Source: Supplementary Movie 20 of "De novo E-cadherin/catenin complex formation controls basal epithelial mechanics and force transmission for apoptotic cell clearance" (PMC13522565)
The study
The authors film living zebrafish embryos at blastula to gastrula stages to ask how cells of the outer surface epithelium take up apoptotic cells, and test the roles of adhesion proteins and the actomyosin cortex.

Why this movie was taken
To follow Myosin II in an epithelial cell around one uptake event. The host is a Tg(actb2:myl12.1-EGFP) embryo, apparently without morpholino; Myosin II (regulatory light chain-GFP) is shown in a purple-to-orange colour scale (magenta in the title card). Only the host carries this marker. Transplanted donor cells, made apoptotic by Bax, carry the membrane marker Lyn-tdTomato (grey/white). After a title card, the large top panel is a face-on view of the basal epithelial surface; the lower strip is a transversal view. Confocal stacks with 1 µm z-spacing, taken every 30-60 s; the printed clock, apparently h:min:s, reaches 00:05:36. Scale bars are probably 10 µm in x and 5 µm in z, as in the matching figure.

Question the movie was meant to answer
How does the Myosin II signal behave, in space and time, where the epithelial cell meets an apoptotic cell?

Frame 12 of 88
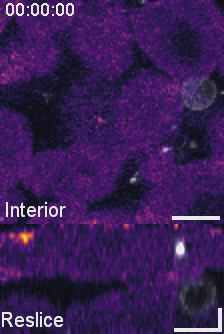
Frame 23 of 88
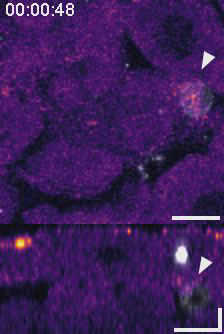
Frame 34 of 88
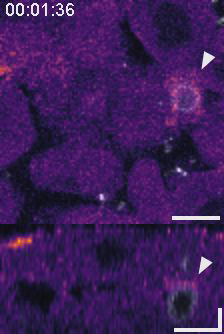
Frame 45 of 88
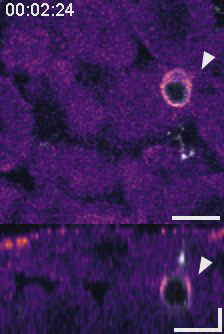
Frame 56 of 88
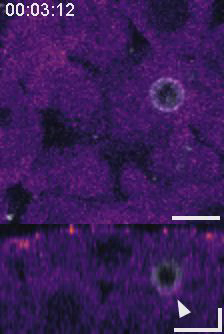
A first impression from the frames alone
The target travels several µm sideways toward the host nucleus while Myosin II is assembled, then mostly stops moving laterally as it enters. Seen: over the first four intervals the target's centre moves steadily toward the side of the presumed nucleus, by roughly 6-7 µm in total judged against the scale bar. The compact particle above it and the nucleus keep about the same lateral position. The target starts on one side of the particle and ends on the other. After the Myosin II belt is lost, lateral movement is small and depth movement dominates. The notes mention only one 2 µm sideways step. Inference: uptake may have two transport phases, a lateral drag along the basal surface coupled to cortical Myosin II flow, then inward carriage without a coat. That would give Myosin II a traction or positioning role before closure. Deep cells pushing from the side could do the same.

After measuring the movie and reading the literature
Dying cell slides sideways while being swallowed
In one filmed event, a dying cell shifted sideways by about its own width while a zebrafish surface cell swallowed it, but much of the shift happened while it was already moving inward, so there were not two clean transport steps, and whether myosin does the pulling was not tested.

The key test of the interpretation, lateral speed with Myosin II inhibited, cannot be run on these movies, and the claimed two-phase order came out against it.

The slide itself is real in this one event. A ring fitted to the target in both panels puts its centre at x = 198, 196, 185, 176 and 167 px over the first five time points: 6.6 µm, about one target diameter. The particle inside the epithelium and, from 0:48, the nucleus hardly move, so stage drift does not explain it. After 3:12 the target keeps its lateral place relative to the nucleus.

The order is wrong. Depth barely changes for 96 s, but from 1:36 to 3:12 the target moves about 3.6 µm sideways and 5.2 µm inward together, and the largest inward step coincides with a full lateral step. Only eight distinct time points exist.

Part of the shift is shared with the surroundings. The adjacent deep cell accounts for about half of the x movement and moves more than the target in the first interval; it also moves in y, which the target does not.

Myosin II appears as a host-facing crescent at 0:48, surrounds the target by 1:36-2:24 and is lost by 3:12, so the last lateral step spans its loss. The target starts near the host's edge with an extracellular pocket on its far side. The simplest reading, an untested inference, is one-sided capture: wrapping a target from one side moves its centre by about a diameter, on top of deep-cell movement. The paper finds that Blebbistatin does not reduce clearance in wild type, which gives no support to an essential pull but did not measure displacement.

Repeats are thin. Of four other movies opened, one was measured reliably: Movie 16 has a pre-entry shift of 7.2-7.6 µm against EVL vertices but only about 4 µm against the adjacent deep cell, and lateral movement continues after entry by about 3.8 µm, which goes against 'then stops'. Movies 15 and 24 give rough values of 8-9 and 3 µm. Movie 21 was not tracked.

The paper already tracks lateral target movement and attributes it to epithelial protrusions, with control mean speeds near 5 µm/min; 2.1 µm/min here is unremarkable. Supplementary Fig. 6C shows what appears to be the first frame. Fig. 6A could not be viewed. Macrophage work links myosin II to closure and target translocation. What remains new is a small per-event measurement of a known kind of motion.

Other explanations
1. Deep-cell pushing or flow is the main cause (about 30%). For: shared x movement here and a partly shared shift in Movie 16. Against: the neighbour also moves about 3.7 µm in y, which the target does not, leaving about 5 µm of relative motion.
2. Myosin II-driven drag along the basal cortex as a separate phase (about 5-10%). For: crescent precedes most of the shift. Against: phases overlap; the last lateral step spans loss of the ring; Blebbistatin does not reduce clearance in wild type (p = 0.74), though that end point does not measure displacement. Tests needed and not possible here: lateral speed under Myosin II or ROCK inhibition, cortical flow, membrane marker.
3. Epithelial-arm pushing (cannot be excluded). Speed about 2.1 µm/min is below the control mean of about 5 and maximum of about 14 µm/min, read by eye from Supplementary Fig. 2M,N. F-actin is not labelled here.
4. Stage drift or cropping (under 5%). Particle and nucleus stay within a few px while the target crosses.
5. Changing face-on or reslice plane. Both panels agree in x, but y, z and landmark comparisons are weakened.

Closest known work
Nearest opened: PMC13522565 (source). Same tissue and targets; lateral target movement at several µm/min attributed to epithelial protrusions. Left as new: only a per-event measurement of the sideways shift during one Myosin II-marked uptake.
PMC8585483 (opened at passages): macrophage myosin II acts in late cup constriction and closure; squeezing can suddenly translocate a target into or out of the cup. Differs: deformable beads in culture, sudden popping.
Hoijman et al. 2021: known only through the source; not found in a check, not opened.
PMC9485704 (abstract only): MRCKbeta/myosin II in RPE cup formation and internalization.
PMC7262594 (abstract only): fly macrophages have two engulfment modes.

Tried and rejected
Block-wise deep-cell flow was reliable only in high-NCC blocks; many gave spurious shifts, so only (170,55) was used. Automated target tracks in Movies 15 and 24 jumped to other debris, so author asterisks were used as a rough guide. Movie 16 centroid tracking wobbled and was replaced by ring fitting. Its landmark NCC was 0.82-0.92 for EVL vertices and 0.67 for the deep cell, so the 4 µm figure is the weaker one. Reslice nucleus segmentation failed at 0:00. No Myosin II-inhibited movie of single uptakes is listed, so the causal test could not be run.

